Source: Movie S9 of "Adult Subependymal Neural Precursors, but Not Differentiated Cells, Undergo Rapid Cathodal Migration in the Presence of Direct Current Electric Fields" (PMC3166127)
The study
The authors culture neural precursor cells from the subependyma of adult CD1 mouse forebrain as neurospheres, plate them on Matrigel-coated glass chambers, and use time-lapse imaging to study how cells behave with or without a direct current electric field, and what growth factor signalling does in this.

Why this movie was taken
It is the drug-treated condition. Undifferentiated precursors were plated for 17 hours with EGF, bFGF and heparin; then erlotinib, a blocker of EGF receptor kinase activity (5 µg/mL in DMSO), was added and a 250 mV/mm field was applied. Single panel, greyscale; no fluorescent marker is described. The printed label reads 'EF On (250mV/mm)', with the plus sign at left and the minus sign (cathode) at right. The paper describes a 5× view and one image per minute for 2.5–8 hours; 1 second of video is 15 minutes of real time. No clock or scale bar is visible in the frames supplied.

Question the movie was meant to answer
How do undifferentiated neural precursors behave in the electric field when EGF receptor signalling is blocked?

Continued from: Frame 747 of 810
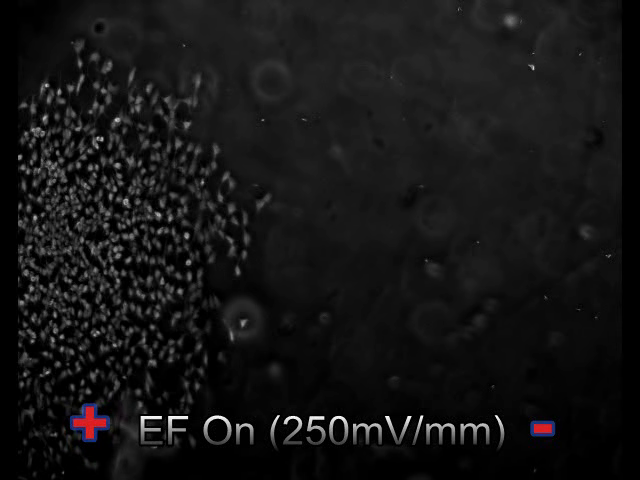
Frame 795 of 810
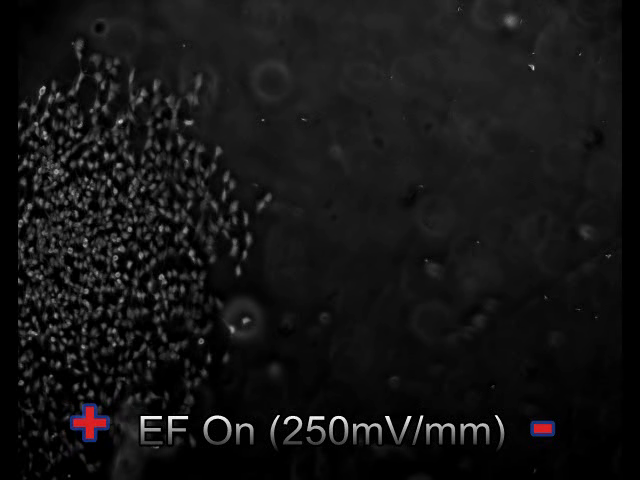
The precursors near the end of the movie behave much as they have throughout, still dividing, reshaping and creeping outward. One of the round cells just behind the front stays spherical, then splits into a close pair that dims and flattens among its neighbours. This confirms that at least one of the roundings I left open was mitotic. On the lower rim, a slender precursor pulls in almost in place and becomes a bright-edged ball, without daughters yet, and another round cell appears deeper in the colony. The bright cluster nearer the anode finally loses its outlines, consistent with re-spreading. One cell on the upper front shortens and brightens, so contractility persists.

The leader and its partner gain no clear ground, but the rim as a whole still drifts cathodally by about a fifth of a cell length, and the flanks outward by about as much.

With EGF receptor kinase blocked, the cells therefore remain viable, adhesive and proliferative, but show no sustained, rapid cathodal migration. In the same study's untreated culture, the whole colony moves to the cathode under this field. Protrusions here are probably not stabilised into one leading edge, though without a vehicle control the drug's share can't be fixed.

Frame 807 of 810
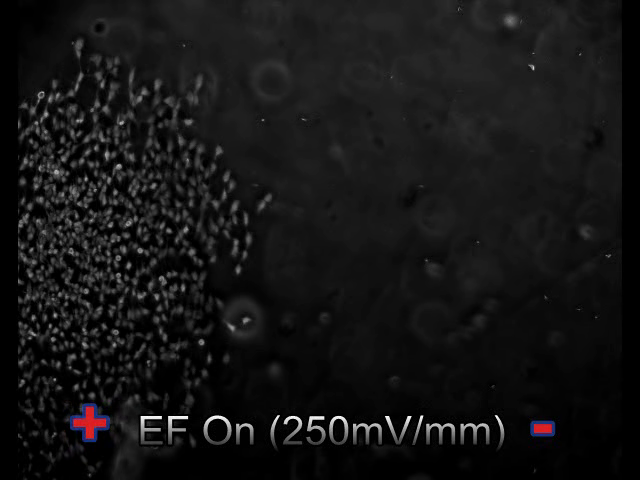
The precursors gain no clear ground toward the cathode in these last few frames; the leader, its partner and the rim cells behind them hold their positions by eye. The colony's slow average creep continues at its earlier rate, so there is no late recovery of rapid directed travel.

Rounding continues. On the upper rim toward the anode, an elongated, bright-edged cell draws in its tapered end and becomes a nearly round ring, its centre shifting slightly back toward the colony. This probably reflects cortical actomyosin tension as adhesions release, either on entering mitosis or in a transient retraction; no daughters are visible. In the upper interior another cell becomes rounder and brighter, also without a pair.

The cells thus end the movie attached and contractile with EGF receptor kinase blocked. The overall result is weak, slow cathodal displacement despite persistent shape change and division. Untreated precursors in the same field move far more directly, which suggests that EGF receptor signalling normally helps turn protrusion into persistent, guided migration; a vehicle-only culture would be needed to establish that.

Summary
Neural precursors crawl by protruding, gripping matrix and contracting. Here they kept all three abilities under erlotinib but rarely combined them into persistent travel. The playback rate isn't given, so I use frame numbers; at 30 frames per second and 15 minutes per second, the movie would last about 6.75 hours.

By frame 63, rim cells had retracted processes and some had rounded. Untreated cells without a field also become compact early, so this need not be the drug. From about 60 to 350, cells across the colony turned their long axes perpendicular to the field and kept them so. Crawling was slowest before about 350 and then quickened. Clear divisions run throughout, from about 140 to 770.

Summed over the movie, the leading cells advanced about six cell lengths toward the cathode and much of the cathodal rim three to six. The upper flank spread by up to about five across the field, and cells also filled ground below. The leader nearly stopped after 637, though the rim kept creeping. The colony thus expanded slowly outward, without a rapid cathodal exodus.

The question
With EGF receptor kinase blocked, precursors stay attached, active and dividing, but they do not show the strong cathodal migration of untreated cells. The study's other movies provide the comparison. In the untreated field movie the whole colony, including its anodal side, moves to the cathode: tracked cells gain about 11 to 12 image units per 60 frames, with mean directedness (cosine to the cathode) about 0.84. With no field, untreated cells average about 0.5 units and 0.04. Here the figures are about 2 units and 0.37, roughly a fifth of the untreated displacement, assuming equal scale and frame rate.

Even that partly overstates guidance, because only the cathodal part of the colony is in view, and flank cells move outward across the field about as fast as rim cells move cathodally. Cells deepest in view also drift slightly cathodally, so a weak residual bias can't be excluded. Before frame 350, speed here was about a third of that in the untreated field movie, so both speed and direction seem affected. There is no vehicle-only, drug-without-field or anodal-edge view, and the movie does not report receptor activity, so the cause is inferred.

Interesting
1. Cells align across the field although they are not strongly guided by it. Orientation starts random, is clear at the rim and flanks by about 115 and colony-wide by about 350. It appears both where the free edge runs along the field and where it runs across it, so edge effects don't explain it. Alignment also grows in the untreated field movie but not without a field. Lung cancer cells align perpendicular to a field too [PMC3739739]. Alignment and guided migration may therefore use separable pathways, only the second needing EGF receptor kinase. I'm fairly confident of the alignment, less of its cause. Rotate or switch off the field under erlotinib, and label actin and microtubules.

2. At least ten round cells split cleanly (for example at about 140, 210, 260, 320, 485, 610, 640, 660, 723, 746 and 770), many after roughly 30 to 50 frames as spheres. Division continues while guidance is weak, but the rate is unknown. Image a histone reporter, score EdU, check phospho-EGFR, and compare with and without bFGF.

3. Three cells at the front join, abut and separate. A companion pulls itself up against its neighbour just before 443, and a follower breaks free and closes on the leader at 573 to 637. Contact-assisted crawling could explain this, but the mechanism is a guess. Track isolated and paired cells with Rac and myosin reporters, then disrupt contacts.

